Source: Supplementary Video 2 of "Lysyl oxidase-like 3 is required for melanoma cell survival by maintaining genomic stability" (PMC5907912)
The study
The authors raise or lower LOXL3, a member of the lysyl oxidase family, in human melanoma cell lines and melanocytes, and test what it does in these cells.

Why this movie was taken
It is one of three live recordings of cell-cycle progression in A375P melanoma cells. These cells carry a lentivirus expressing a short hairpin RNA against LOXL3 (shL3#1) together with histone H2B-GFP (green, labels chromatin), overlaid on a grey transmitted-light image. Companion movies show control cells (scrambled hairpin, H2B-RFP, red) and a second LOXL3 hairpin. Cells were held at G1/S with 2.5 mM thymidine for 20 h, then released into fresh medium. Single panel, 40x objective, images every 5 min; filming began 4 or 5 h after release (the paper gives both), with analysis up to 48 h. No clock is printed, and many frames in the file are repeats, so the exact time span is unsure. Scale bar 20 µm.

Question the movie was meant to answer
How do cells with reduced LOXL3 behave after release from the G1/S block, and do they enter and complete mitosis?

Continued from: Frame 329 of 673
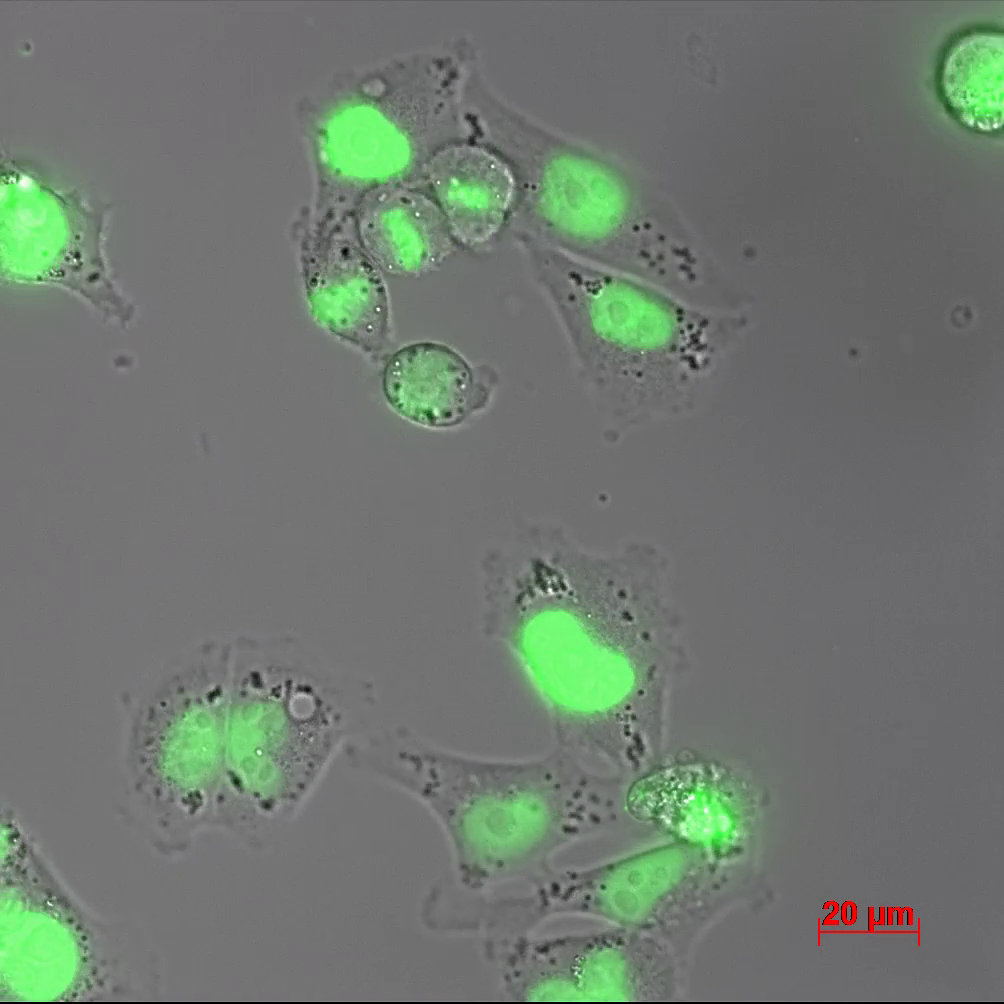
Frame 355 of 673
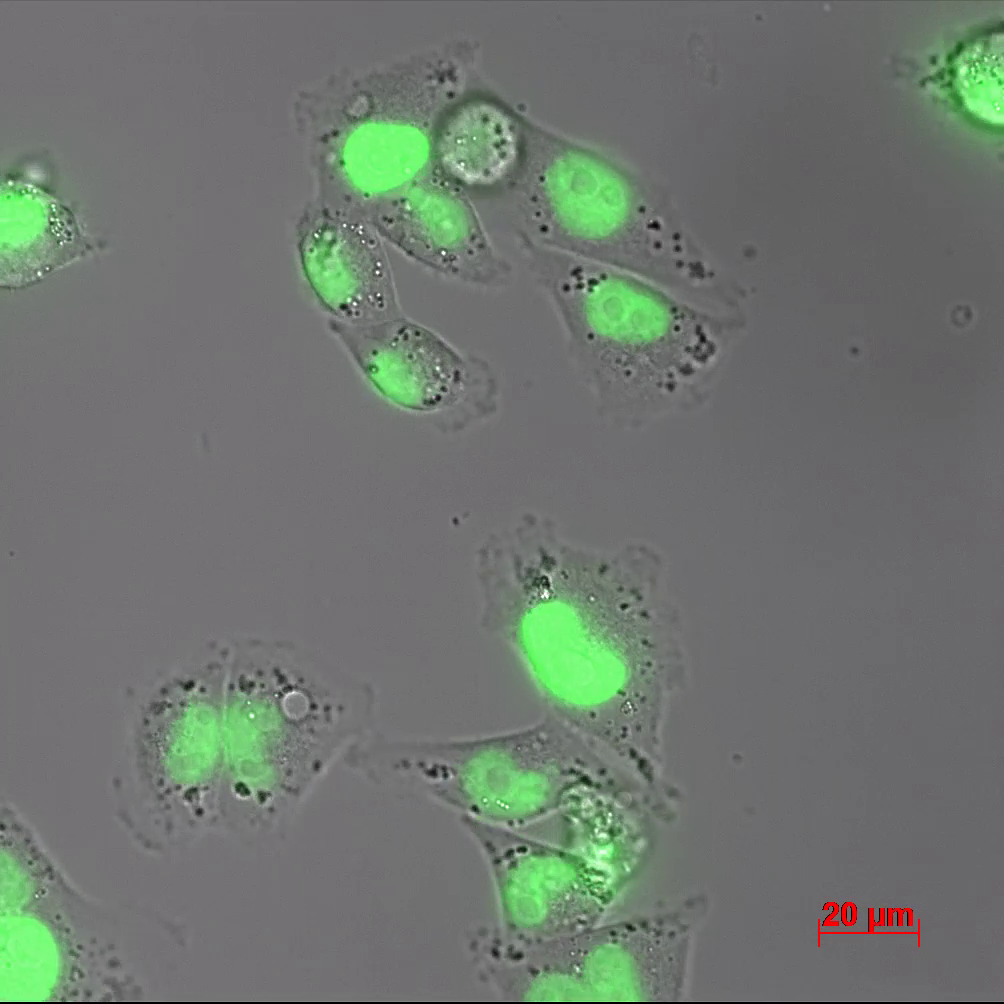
The LOXL3-knockdown cells leaving their probable second mitosis are now re-entering interphase, and no further cell starts dividing. In the first pair, the daughter that had stayed round loosened, spread and elongated late in the interval, so both sisters now adhere and touch only at their tips. Their H2B-GFP nuclei are still patchy, as expected early in G1. The second pair exits unevenly: one daughter quickly became spindle-shaped with a decondensing nucleus, while its sister stays round and granular, its H2B-GFP dim and diffuse. That sister sits above focus, so its dimness may not mean lost chromatin; slow re-adhesion is likelier than death, given the earlier late spreader.

The polygonal cell's lower daughter stretched out a long process, then abruptly retracted and shifted, and the dead cell's body moved with it, probably stuck to it. H2B-GFP in that corpse is now scattered and weaker, fitting continued chromatin breakdown and leakage. The central bright cell keeps its indented interphase nucleus, still undivided.

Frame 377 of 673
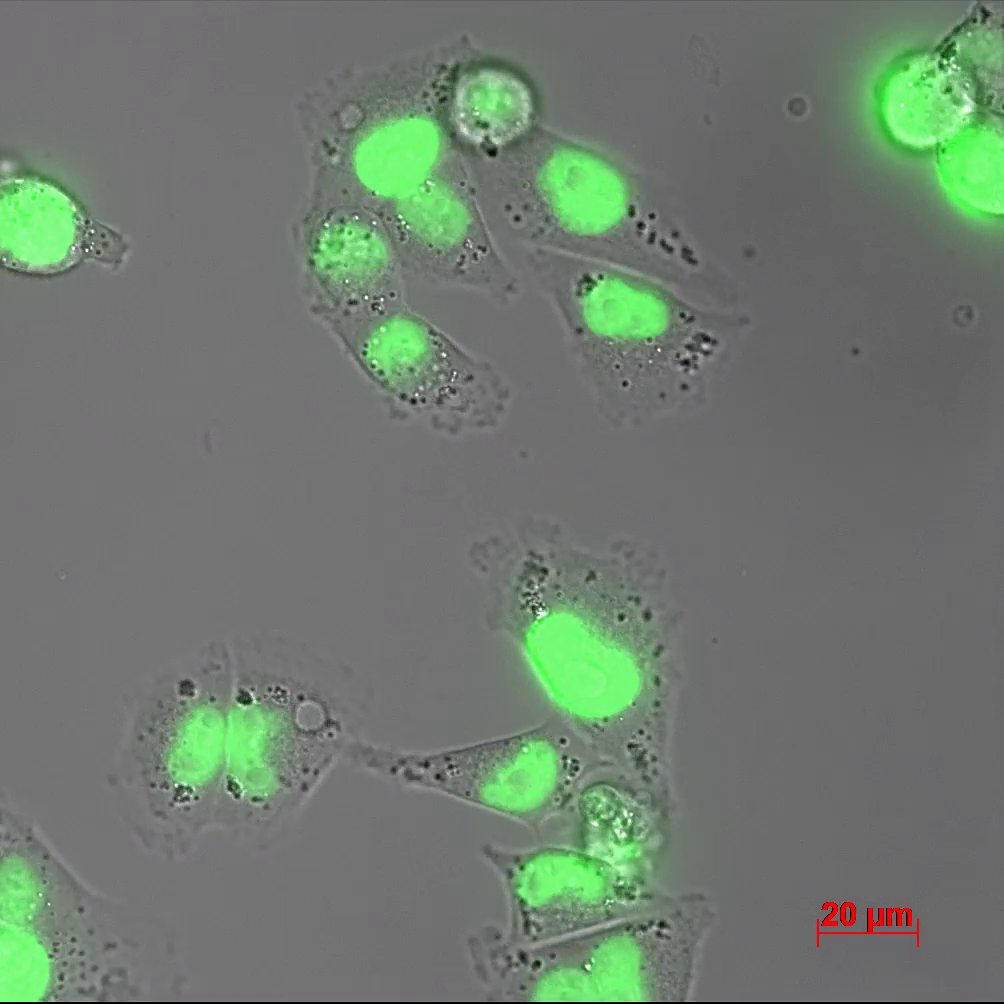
The LOXL3-knockdown cells that left the probable second mitosis keep rebuilding interphase, and no spindle plate or anaphase is visible. The first upper pair has flattened further: the lower sister pushes out a broad lamella, while the other's H2B-GFP still looks speckled. The late sister of the second pair remains round and crept along its neighbours, but its nuclear H2B-GFP is visible again, supporting the view that its dimness came from focus rather than chromatin loss.

At the upper right edge, a bright rounded cell gave way to a cluster with two bright round bodies. These could be fresh daughters or neighbours moving in; their saturated H2B-GFP and position hide any division. The far-left cell rounded again, leaving a short tail; with no plate visible, contraction remains likelier than mitosis.

The central bright nucleus lost most of its indentation without dividing, so that was probably reversible deformation by cytoskeletal forces. The polygonal cell's upper daughter shortened and then re-extended its process, remaining motile beside the persisting corpse.

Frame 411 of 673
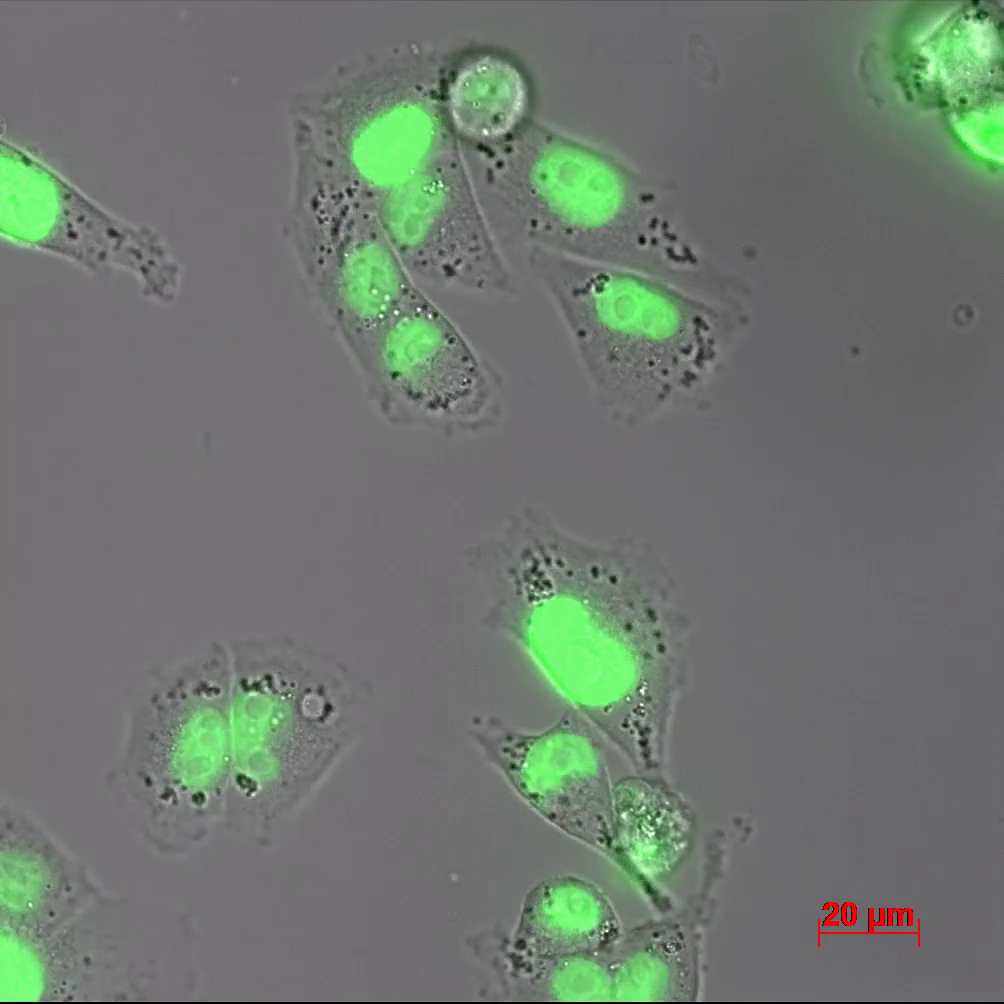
The LOXL3-knockdown cells stay in interphase, with no metaphase plate or anaphase visible, and most of the activity is motility. The polygonal cell's upper daughter abruptly retracts its long process, puts out a broad lamella that soon collapses, then repolarises with a tail beneath the corpse. This is probably actin-driven protrusion alternating with myosin-driven retraction. Its lower sister draws in and rounds, but its H2B-GFP stays nuclear and patchy, so this could be contraction or the approach to mitosis.

The far-left cell rounds completely, then stretches out again with one intact nucleus, strengthening the case for contraction without division. In the first upper pair, speckled chromatin has given way to smoother nuclei with nucleolus-like areas, fitting progress through G1.

One lower-left daughter keeps an indented, two-lobed nucleus; this may reflect uneven nuclear reassembly after the long plate hold, or simple deformation. The second pair's late sister is still round, so lasting failure to re-adhere is now more plausible. At the upper right edge, a bright round cell flattens late, showing it is alive, but not whether it divided.

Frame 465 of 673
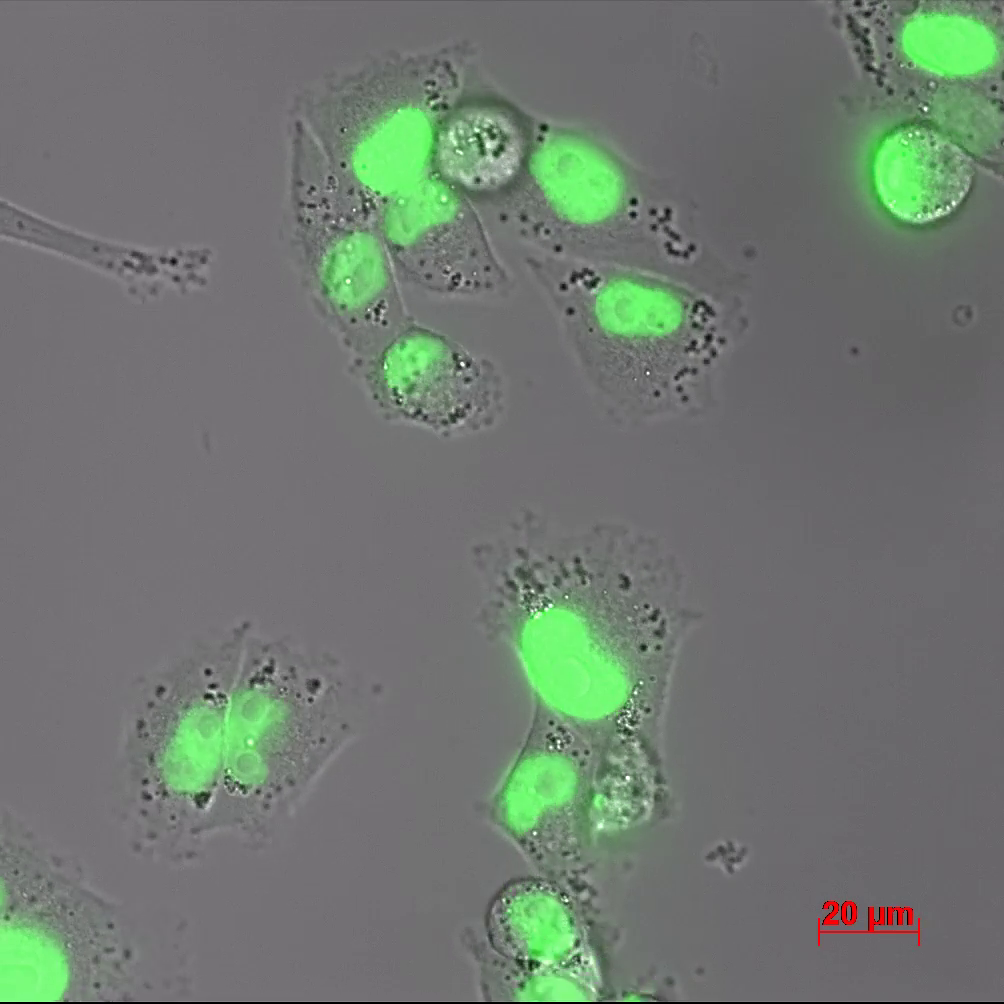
No LOXL3-knockdown cell clearly enters mitosis here. The population remains in interphase and is mostly moving. The polygonal cell's upper daughter holds its tail for much of the interval, then quickly retracts it and compacts against the central bright cell, probably as rear adhesions yield to myosin tension. The corpse shifts with it, still probably attached, with its H2B-GFP reduced to a small clump. At the bottom edge, another cell withdraws its long process and leaves a granular fragment behind. The far-left cell's nucleus moves out of view, trailing a long tail, which confirms migration.

The lower sister stays round, but its patchy chromatin never forms a plate, so contraction or stress now seems likelier than mitotic entry. The lowest cell of the upper cluster also draws in with a patchy nucleus, which could be either contraction or early preparation for mitosis. At the upper right, a round cell with H2B-GFP massed to one side persists beside spread neighbours, its cycle state unclear.

The central nucleus is indented again, supporting reversible deformation. One lower-left daughter loses its large vacuole while its two-lobed nucleus persists.

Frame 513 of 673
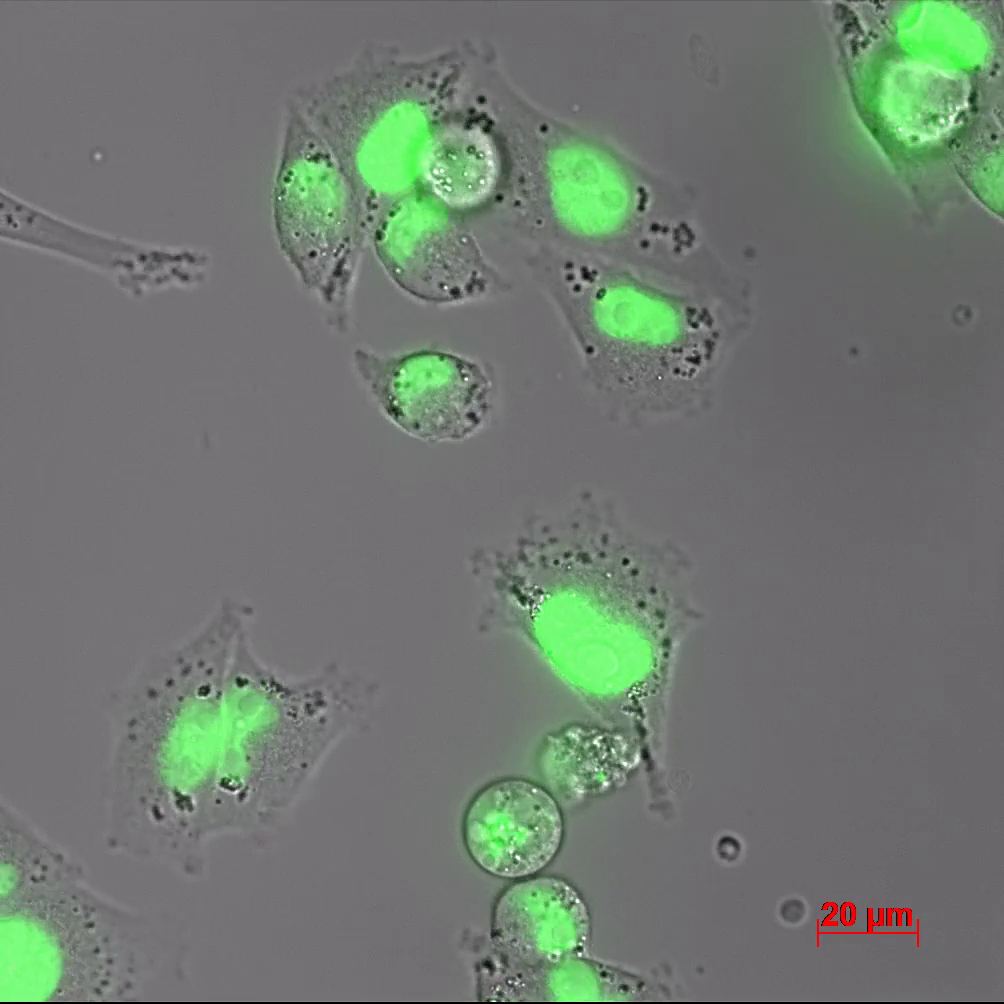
Death now reaches a LOXL3-knockdown cell born during the movie: the polygonal cell's upper daughter dies from interphase, so completing mitosis did not guarantee survival. It was still spread with one intact, lobed nucleus, then rapidly detached into a cluster of blebs with its H2B-GFP packed into a cap. This fits caspase-driven actomyosin contraction and chromatin compaction. The blebs soon gave way to a smooth, swollen sphere, where H2B-GFP clumps and faint signal spread through the cell body suggest nuclear breakdown and lost osmotic control. No plate preceded this, so it was not death in mitosis; whether its earlier mitosis, the knockdown or culture stress contributed is unknown. The retractions I read as motility may have included early stress.

Its lower sister remains round with patchy chromatin and no plate. In the upper cluster, the lowest cell and its left neighbour pull apart, drawing out a thin tether that finally gives way. No cell clearly divides.

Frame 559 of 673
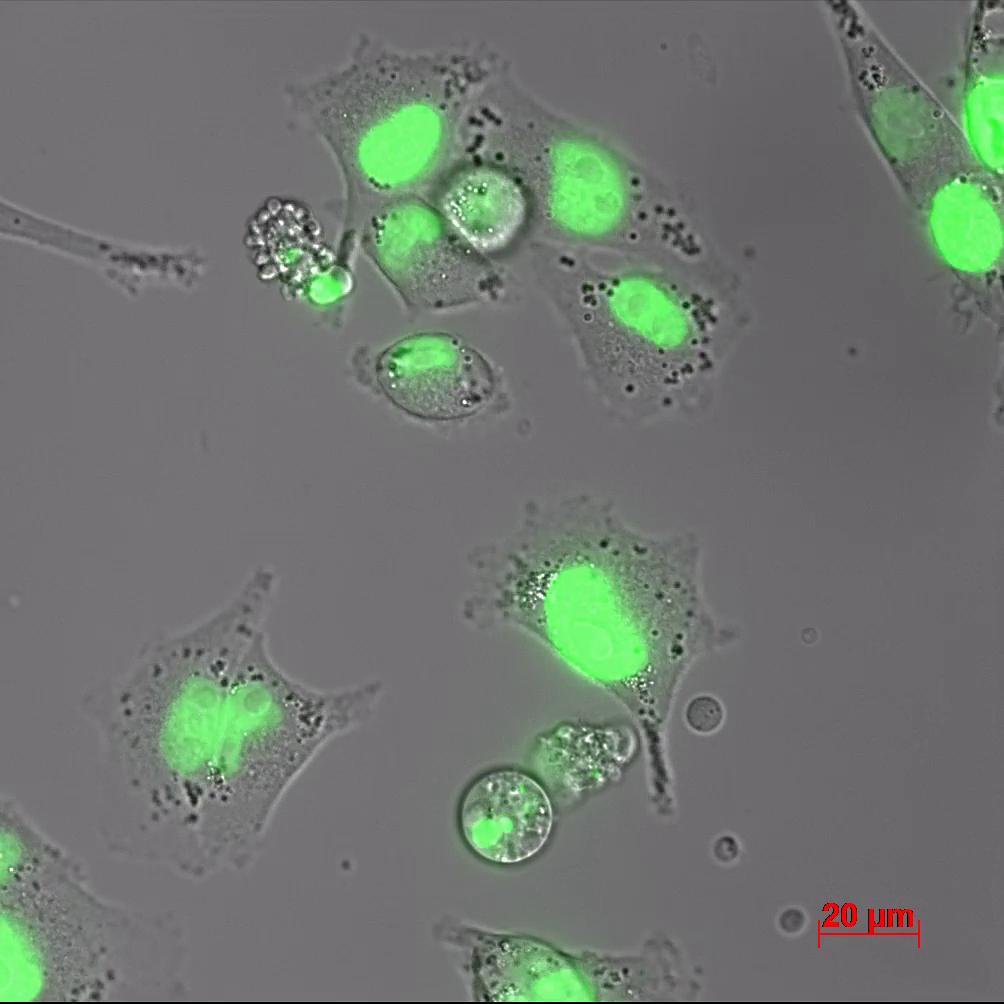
Another interphase death occurs in the LOXL3-knockdown population, the fourth visible in this field, and no cell clearly divides. The left cell of the upper cluster, whose nucleus was patchy but unaligned, rapidly rounds up into a mass of blebs. H2B-GFP first stays within the blebbing body, then collapses into a dense cap with smaller fragments. That order fits caspase-driven contraction followed by chromatin compaction. No plate precedes it, so this is not death in mitosis. The cell came from the first second-round division, and the lowest upper cell is its sister, so even two apparently clean mitoses did not secure its survival.

In the already dead polygonal-cell daughter, scattered chromatin gathers into smooth, dense globules inside a vacuolated sphere, as in late nuclear degradation. Its round sister slides to the bottom edge and flattens there over a neighbour, probably re-spreading without having formed a plate, so its long rounding was reversible.

The lowest upper cell stays compact, its chromatin drawn into an off-centre streak; this could be folding, stress or early condensation. At the upper right, the rounded cell gives way abruptly to spread cells with intact nuclei, probably through re-adhesion, though overlap and sliding neighbours could explain it too.

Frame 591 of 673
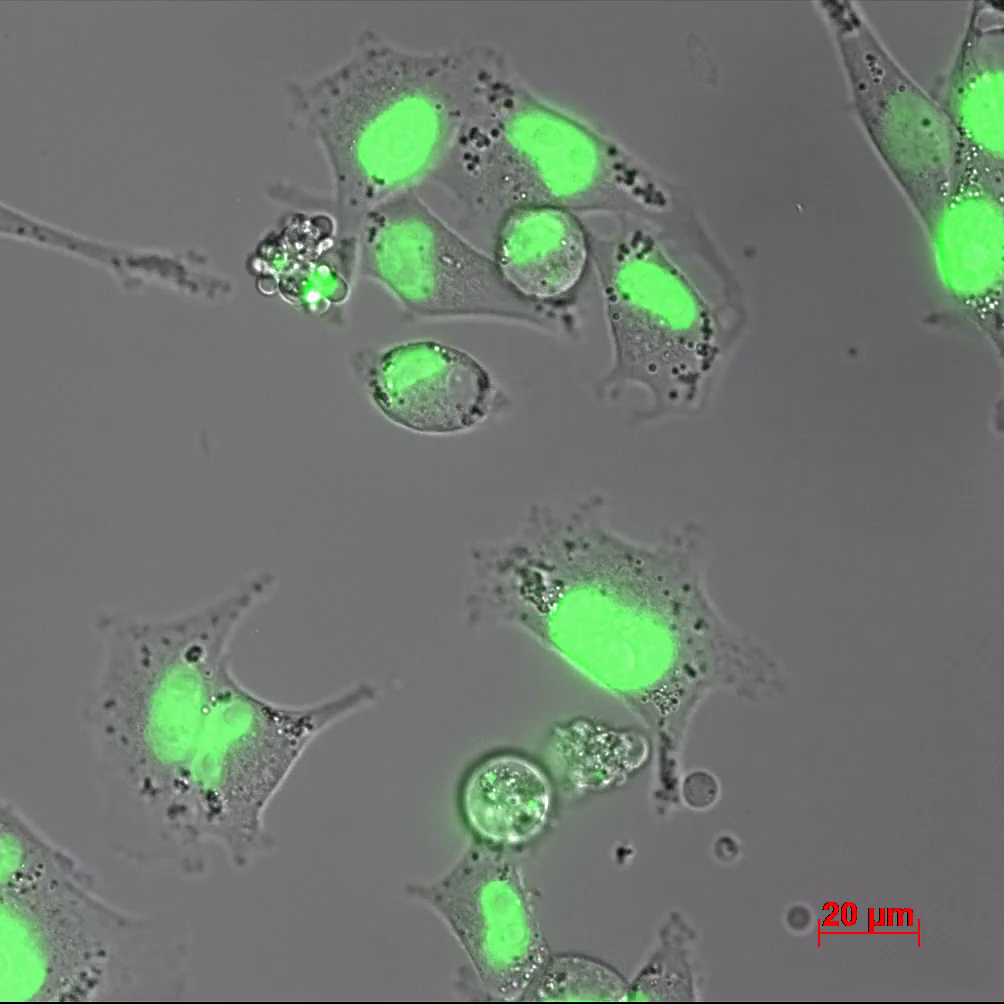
A LOXL3-knockdown cell at the bottom edge enters mitosis late in this interval, the first clear entry since the second-round pair. Its smooth H2B-GFP nucleus breaks into ragged, condensed chromatin, and the cell then rounds up, mostly below the edge. This fits nuclear-envelope breakdown and prometaphase; its earlier history is hidden.

Beside it, a spread cell with one intact elongated nucleus moves up to the swollen corpse. It is probably the corpse's round sister, now re-spread and migrating.

The lowest upper cell's chromatin streak broadens into an uncondensed, off-centre nucleus as a vacuole appears and persists beside it. That argues against early condensation and favours a nucleus folded or squeezed by a contracted, perhaps stressed, cell. The second pair's round sister slides between its neighbours and shows one off-centre nucleus, so it survives but still fails to spread.

In the blebbed upper cell, the H2B-GFP cap abruptly splits into smaller pieces late in the interval, fitting apoptotic nuclear fragmentation. The swollen polygonal-cell daughter likewise loses its large globules to scattered clumps, probably as its chromatin disintegrates, though rotation could contribute. The two-lobed nucleus persists, so its shape is not a passing deformation.

